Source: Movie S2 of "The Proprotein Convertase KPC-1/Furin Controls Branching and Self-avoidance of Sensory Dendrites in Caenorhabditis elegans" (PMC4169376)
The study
The authors study the PVD touch-sensing neuron, which in wild type has a primary dendrite running forward and backward from the cell body, with secondary, tertiary and quaternary branches in a regular pattern. They ask what the protein-cutting enzyme KPC-1/furin does in building this dendritic tree.

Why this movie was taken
It is the mutant half of a live-imaging comparison; Movie S1 shows wild type. The animal is an immobilised L3 larva carrying the kpc-1(gk8) deletion, a presumptive null. PVD is labelled with GFP (wdIs52, F49H12.4::GFP), shown in white. In the companion movie's caption, the largest bright spot on the right is the PVD cell body and small bright spots are gut autofluorescence; the layout here looks similar. Single panel; each frame is a projection of a spinning-disk confocal z-stack (63x, 0.5 µm steps), 5 min apart. Filming was started around the beginning of secondary branch development. The clock (h:min) runs 00:00 to 02:35. Scale bar 20 µm.

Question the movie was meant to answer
How do PVD dendrite branches behave over time in an animal without working kpc-1?

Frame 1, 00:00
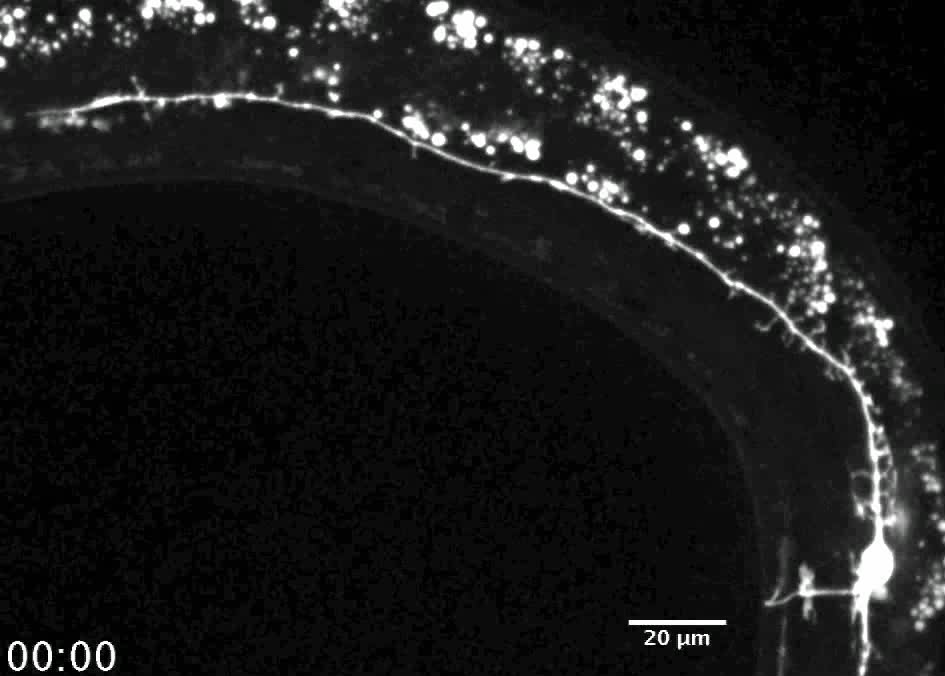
PVD is a touch-sensing neuron that spreads its dendrites in a thin layer just beneath the skin. In wild type, secondary branches leave the primary dendrite at right angles, reach the edge of the body-wall muscle, and turn there to form tertiary branches, which carry the quaternaries. Other work shows that the PVD receptor DMA-1 reads the skin cues SAX-7 and MNR-1 to guide this growth, and that SAX-7 is rich in two places: along the tertiary lines, and around the seam cells next to the primary, a zone that secondaries must first leave (PMC4811766). KPC-1/furin is a secretory-pathway protease that cleaves other proteins to activate or inactivate them. Here it is missing, so the movie asks whether branches still start, extend, retract and find their territory.

At the start, this L3 neuron has already built its primary dendrite, a long continuous process running from the cell body, with another leaving in the opposite direction. Outgrowth of the primary therefore does not require KPC-1. Higher-order branches have started but reach only about 3-6 µm. They crowd near the cell body, and several there and near the bend already hook or run alongside the primary rather than extending straight out. Farther away they are sparse: a midway stub of about 3 µm, a similar gut-facing stub beyond it, and an opposed pair of about 5 µm near the far end. One process crosses sideways from near the cell body and ends about 20 µm from the primary, near the body edge, bearing a small tuft; it is probably the axon heading for the ventral cord, though a secondary dendrite is possible.

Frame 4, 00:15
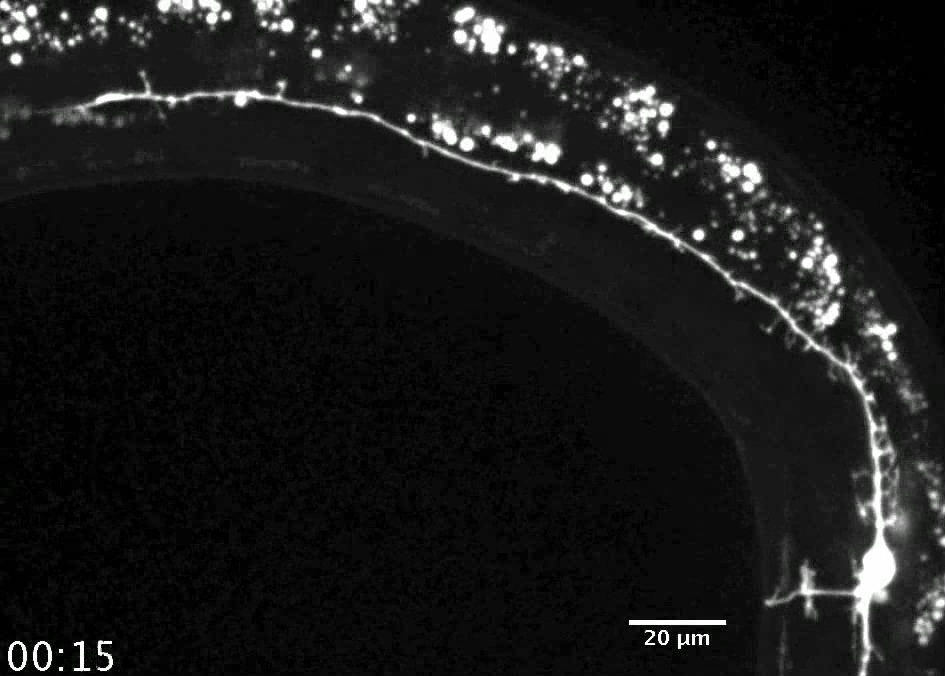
Without KPC-1, PVD spends these 15 minutes reshaping branches it already has rather than adding a spaced set of secondaries. The clearest growth is away from the primary dendrite: the tuft on the sideways process lengthens by roughly 0.7 µm on its head-facing side. The hooked branch before the bend keeps its reach of about 5.5 µm, while the arm that runs along the primary becomes fainter and slightly shorter. The opposed pair near the far end, already present at 00:00, and the midway stub change by about half a micrometre at most.

Beside the cell body the crowded branches keep their earlier layout. The hooked gut-facing twig near the bend is now covered by gut granules, so its state cannot be judged.

Such small changes over minutes probably reflect local actin assembly and disassembly as tips sample the skin. Whether escape from the primary needs KPC-1 is still open, because short, unstable branches are also expected early in normal development. The gut slides about 3 µm along the body while the dendrite moves less and unevenly, so displacement here is not dendrite growth.

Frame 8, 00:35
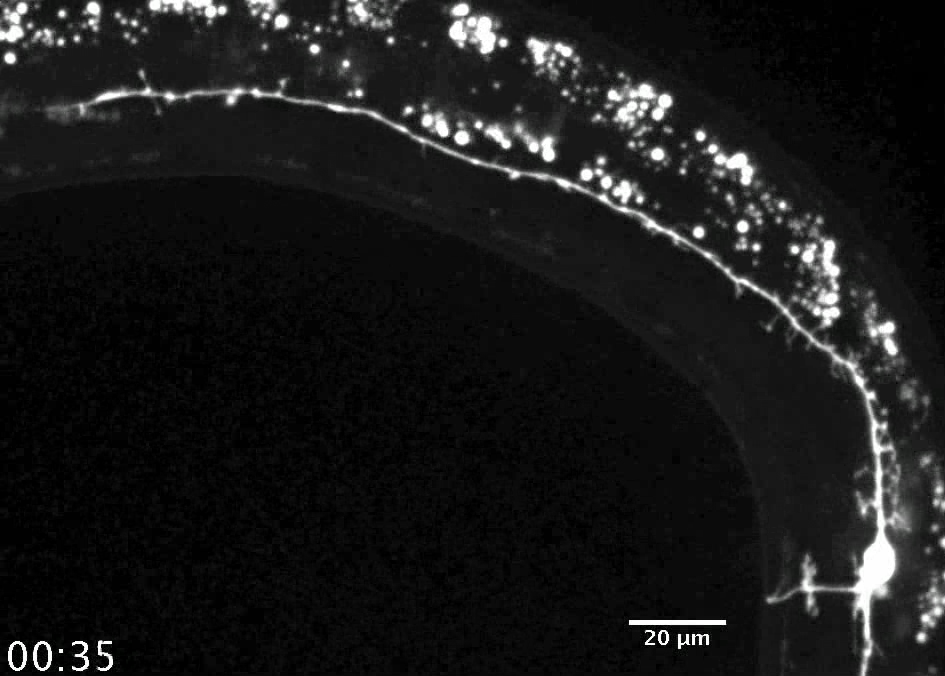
The branches keep remodelling close to the primary dendrite but gain almost no ground there. The hooked branch before the bend keeps its tip about 5.5 µm from the primary throughout these 20 minutes, the midway stub stays near 3 µm, and the opposed pair near the far end stays near 5 µm. Beside the cell body, the looped gut-facing branches rearrange only slightly, and none runs straight outward. The tuft on the sideways process still lengthens a little, by less than half a micrometre, and begins to resolve into separate twigs, so the neuron has not lost the capacity to extend.

Persistence without advance suggests these branches are not simply collapsing; their tips may be held near the primary, or growth and retraction may nearly balance. Other work found that DMA-1 is abnormally high on kpc-1 mutant dendrites and that branches stay trapped in the SAX-7-rich zone around the seam cells (PMC4811766); later work links this to excess MNR-1 in the skin (PMC10546877). Either would fit here, but this GFP label reports none of these proteins, and 20 minutes is too short to separate trapping from a slow start.

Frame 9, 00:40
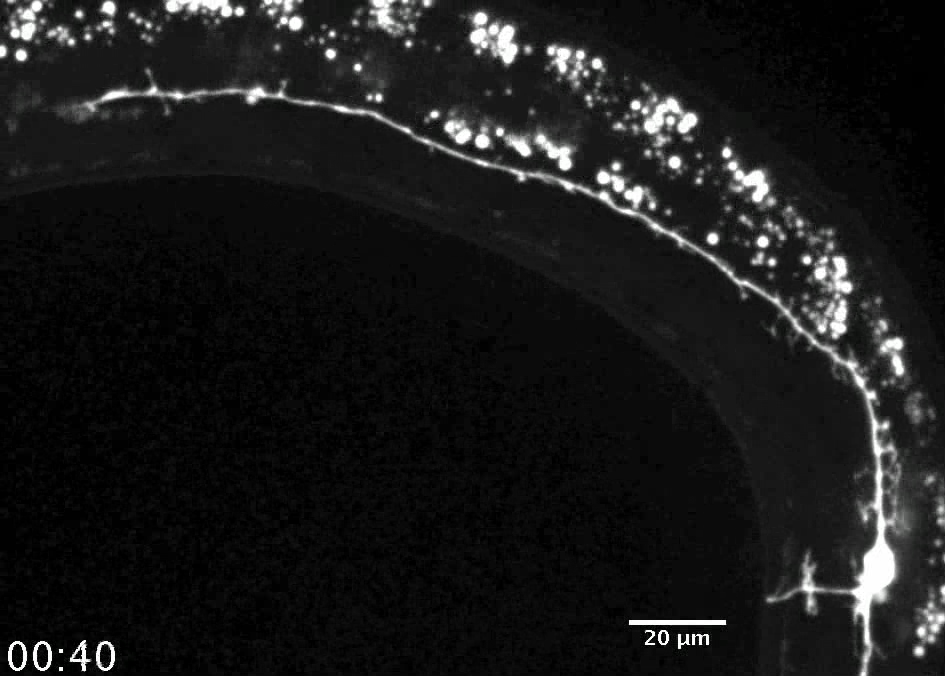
This interval adds no clear growth along the primary dendrite: the neuron keeps its short branches, with their tips still within a few micrometres of it. The hooked branch before the bend has a fainter stalk but ends at about the same distance, and the midway stub dims at the same time, so that only its base is clear. The small stub next to the hooked branch, on the cell-distal side, still ends in a tiny foot, and the curled twigs at the bend and the tangle beside the cell body persist. The distal pair also remains short. On the sideways process, one head-facing twig of the tuft stands clearer and reaches almost 1 µm farther.

Five minutes is brief, but the persistence slightly favours tips that are held close or growing and retracting in balance over wholesale collapse. Two distant branches fading together more probably moved within the imaged depth than thinned or retracted.

The gut granules slid about 3 µm along the body while the dendrite moved much less, as expected if PVD is anchored at the skin and the intestine moves separately beneath it. A granule passing under the primary can therefore mimic a new swelling.

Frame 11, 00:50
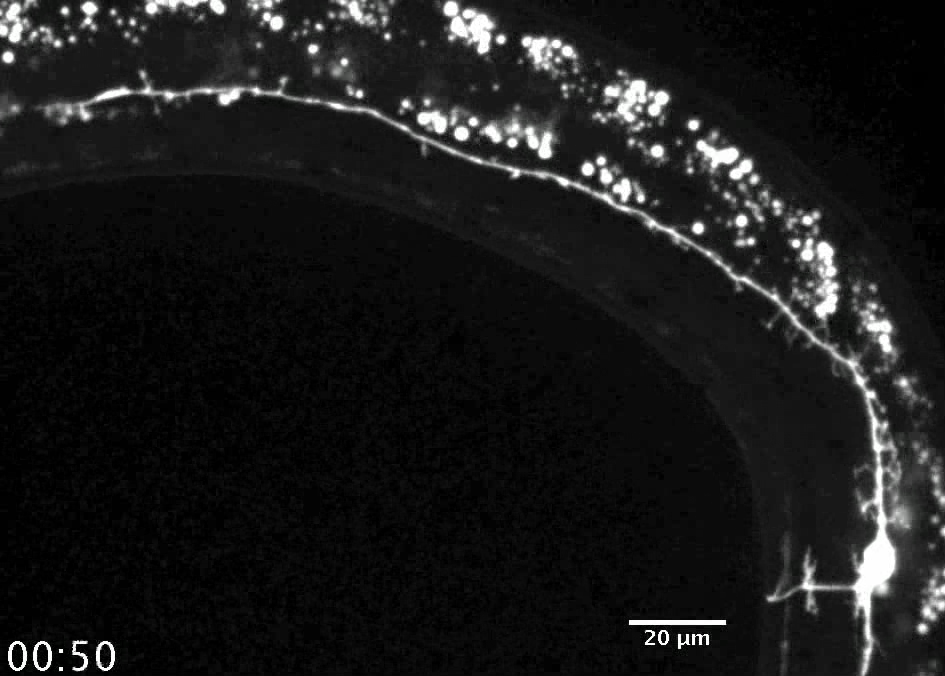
PVD returns to nearly the same arbor it had before the dimming at 00:40, so these 10 minutes show persistence more than turnover. The midway stub is again about 3 µm long, the length it had from the start, and the hooked branch again shows a continuous stalk with its tip at about the same distance from the primary dendrite. Because both recovered together, their fading at 00:40 was probably movement in depth, not retraction and regrowth.

Near the far end, both members of the opposed pair persist: the one on the axon's side stays between 4.5 and 5 µm, and its gut-facing partner keeps a swollen tip. On the nearly bare stretch between the hooked branch and the midway stub, a faint gut-facing stub is visible, leaning along the primary rather than standing out from it.

Beside the cell body the twigs keep their loops, as if turning back or crossing their neighbours, though a projection cannot show contact. Branches that survive yet stay short make failed escape a better explanation than failed initiation, but a delay remains possible.

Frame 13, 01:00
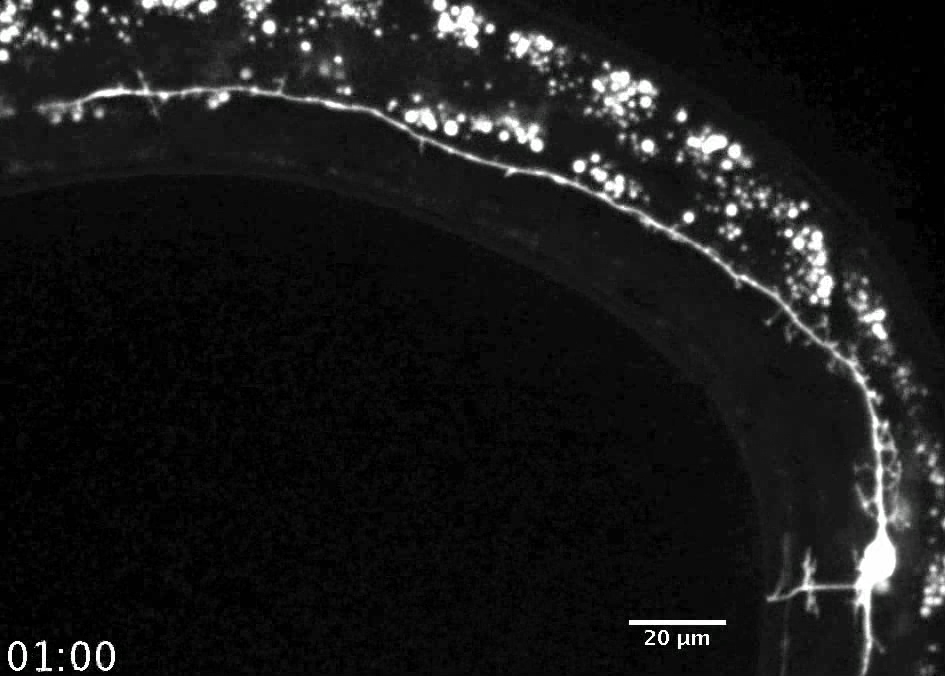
A few PVD tips advance or change shape in these 10 minutes, but without KPC-1 the neuron still gains little territory. Near the far end of the primary dendrite, the process on the axon's side lengthens by almost 1 µm, to about 5.5 µm, with a thin tip, while its gut-facing partner becomes slimmer. Between these and the midway stub, a gut-facing stub about 4 µm long broadens at its tip as if starting to fork. Such slow, local extension would fit renewed actin assembly at the tips, which this label does not show.

Closer to the cell body, the hooked branch ends at about the same distance from the primary, but most of the roughly 3 µm arm that ran along the primary at the start has now withdrawn, leaving a blunt tip. The midway stub gains no length. The curled twig at the bend looks shorter and less looped. A hooked gut-facing twig before the bend is visible again as granules slide away, where one was seen at 00:00, so it probably persisted beneath them.

Confinement is therefore not a frozen arbor: parts extend while others withdraw, with reach hardly changing.

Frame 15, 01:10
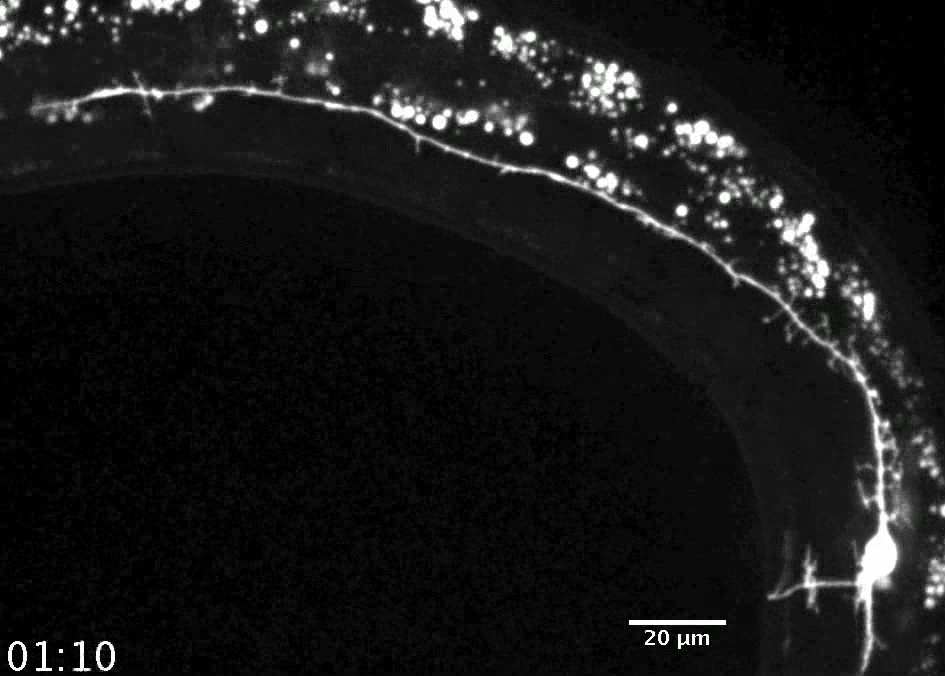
PVD is forking and trimming short branches along its primary dendrite, and without KPC-1 this again yields no outward territory. The gut-facing stub between the midway stub and the far end splits into a Y by 01:05 and still carries two small tips at 01:10, so a branch can ramify only about 4 µm from the primary, well before any tertiary territory. Near the far end, the gut-facing member of the pair draws back by up to 1 µm, while the process on the axon's side holds at nearly 6 µm.

On the nearly bare stretch, the leaning gut-facing stub is clear until 01:05 and only hazy at 01:10; a gut granule lies close to its tip, so this single frame does not establish loss. Opposite the hooked branch, a thin gut-facing spike is visible where traces of it showed earlier between the granules.

The midway stub persists at about 3 µm, and the hooked branch still ends at the same distance from the primary. Survival and forking without advance argue for failed escape rather than simple collapse, but the neuron could still be late.

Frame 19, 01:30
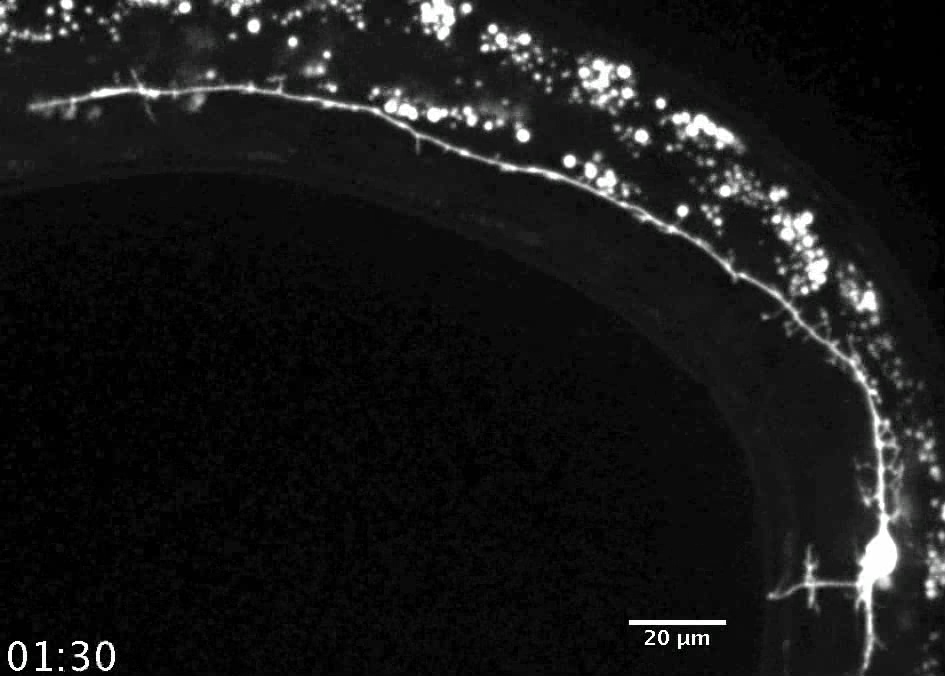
PVD keeps its short branches alive for another 20 minutes, and some now turn along the primary dendrite instead of growing away from it. Between the midway stub and the far end, the forked gut-facing stub has become an L or T shape: an arm about 2.5 µm long runs parallel to the primary, only about 4 µm from it. In wild type such a turn belongs at the tertiary line, so this could be a tertiary-like turn made too early. Near the bend, the hooked gut-facing twig likewise carries an arm parallel to the primary at about 4.5 µm, with a second strut rising to it.

The distal process on the axon's side gains about 0.8 µm and reaches about 6.5 µm; small gut-facing twigs beside it are also clearer. The midway stub measures a little under 4 µm, and the hooked branch still ends at about the same distance. The upright stub on the nearly bare stretch shows again beneath a granule, so it was not lost at 01:10. Beside the cell body, the twigs keep their looped layout.

Tips can therefore fork, turn and extend locally with little gain in reach. That fits too strong a response to skin cues near the primary, such as excess DMA-1 would give, though neither is visible here. The small distal gain leaves some room for delay.

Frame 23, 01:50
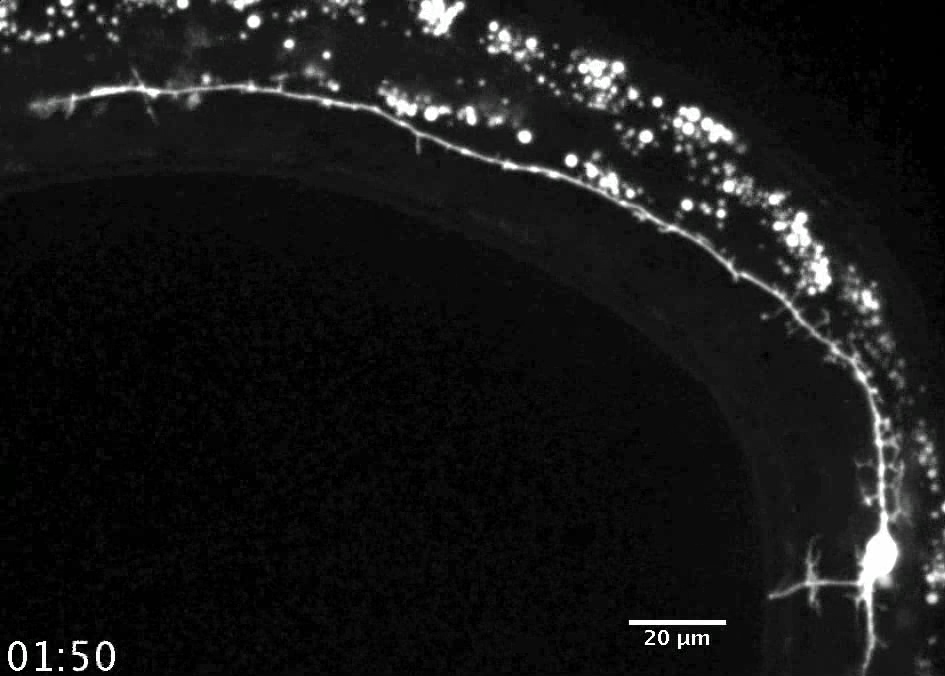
PVD holds its confined shape for these 20 minutes: branches that have turned along the primary dendrite keep that course, and none escapes outward. The gut-facing arch near the bend stays about 4.5 µm from the primary with its arm running alongside it, much as at 01:30, and the T-shaped branch between the midway stub and the far end is also unchanged. On the nearly bare stretch, the gut-facing stub emerges from beneath a granule, about 3 µm tall with a swollen tip. Opposite the hooked branch, the thin gut-facing spike persists.

The midway stub reaches about 4 µm, and the distal process on the axon's side stays between about 6 and 7.5 µm. Beyond it, a short branch about 4 µm long stands clear as granules move off. The hooked branch and the looped twigs beside the cell body keep their layout.

Growth directed along the primary argues against a simple shortage of outgrowth and favours failed escape. Excess DMA-1 could make tips turn or stick near the primary, though that remains inference.

On the sideways process, the longest head-facing twig of the tuft extends a thin, curved tip by about 1 µm, parallel to the primary. Extension is therefore possible away from it, but the process's identity as axon or secondary dendrite remains unsettled.

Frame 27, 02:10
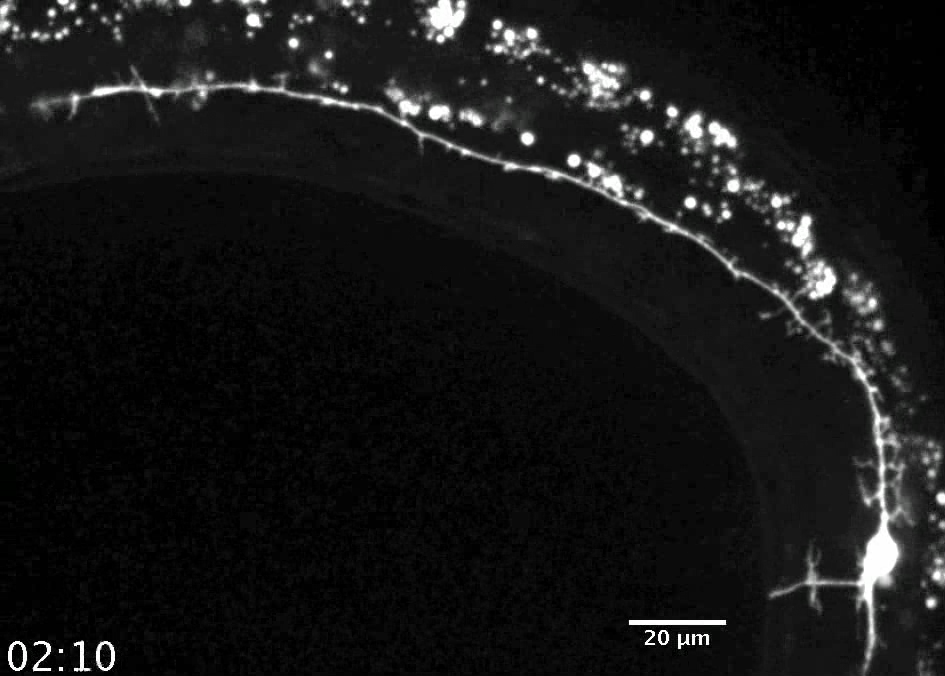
PVD mostly holds its confined arbor over these 20 minutes, but it can still begin a branch late in the recording. Between the T-shaped branch and the distal pair, a swelling on the primary dendrite sharpens into a small gut-facing spike. Other work in wild-type PVD finds that swellings give rise to filopodia (PMC8290545), and this may be the same step; actin is not labelled here.

The other branches survive, with tips changing by about half a micrometre or less. The gut-facing arch near the bend and the T-shaped branch keep their arms alongside the primary, and the hooked branch reaches only slightly farther, about 6 µm. The thin spike opposite it also persists, although granules behind its end obscure its exact length. The opposed distal pair remains, with no clear gain. In the tuft on the sideways process, the twig that had extended by 01:50 is about 1 µm shorter, so that gain was not stable.

A simple delay becomes harder to sustain after more than two hours with so little net reach. Growth and retraction near balance, or adhesion holding tips close, could each produce this; excess DMA-1 would favour the second, but this label cannot distinguish them.

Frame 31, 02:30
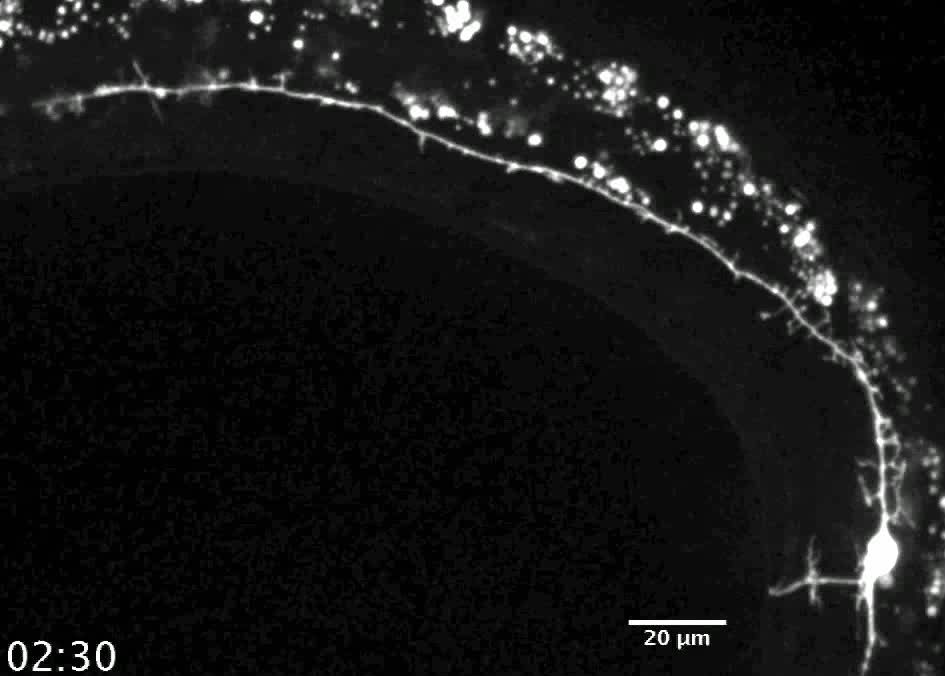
PVD keeps its confined branches and still adjusts their tips, but after two and a half hours without KPC-1 it has not built a regular row of outward secondaries. The arch near the bend and the T-shaped branch farther out keep their arms alongside the primary dendrite. The hooked branch keeps its reach of about 6 µm while its tip looks slightly more swollen. The thin spike opposite it now looks shorter, either withdrawn or partly hidden by granules. Beside the cell body, the gut-facing twigs stand clearer as the diffuse glow behind them fades, but their loops follow the layout seen at the start; a projection cannot show whether they touch.

Near the far end, the gut-facing member of the pair lengthens by about 1 µm, to about 6.5-7 µm, while its partner shows no gain. The tuft twig on the sideways process regains about 1.5 µm, so its growth is reversible. The late gut-facing spike also persists.

Lasting loops and arms beside the primary are what local trapping would leave, although they do not exclude balanced growth and retraction. Excess DMA-1 remains a plausible but unmeasured cause, and a very long delay is not excluded.

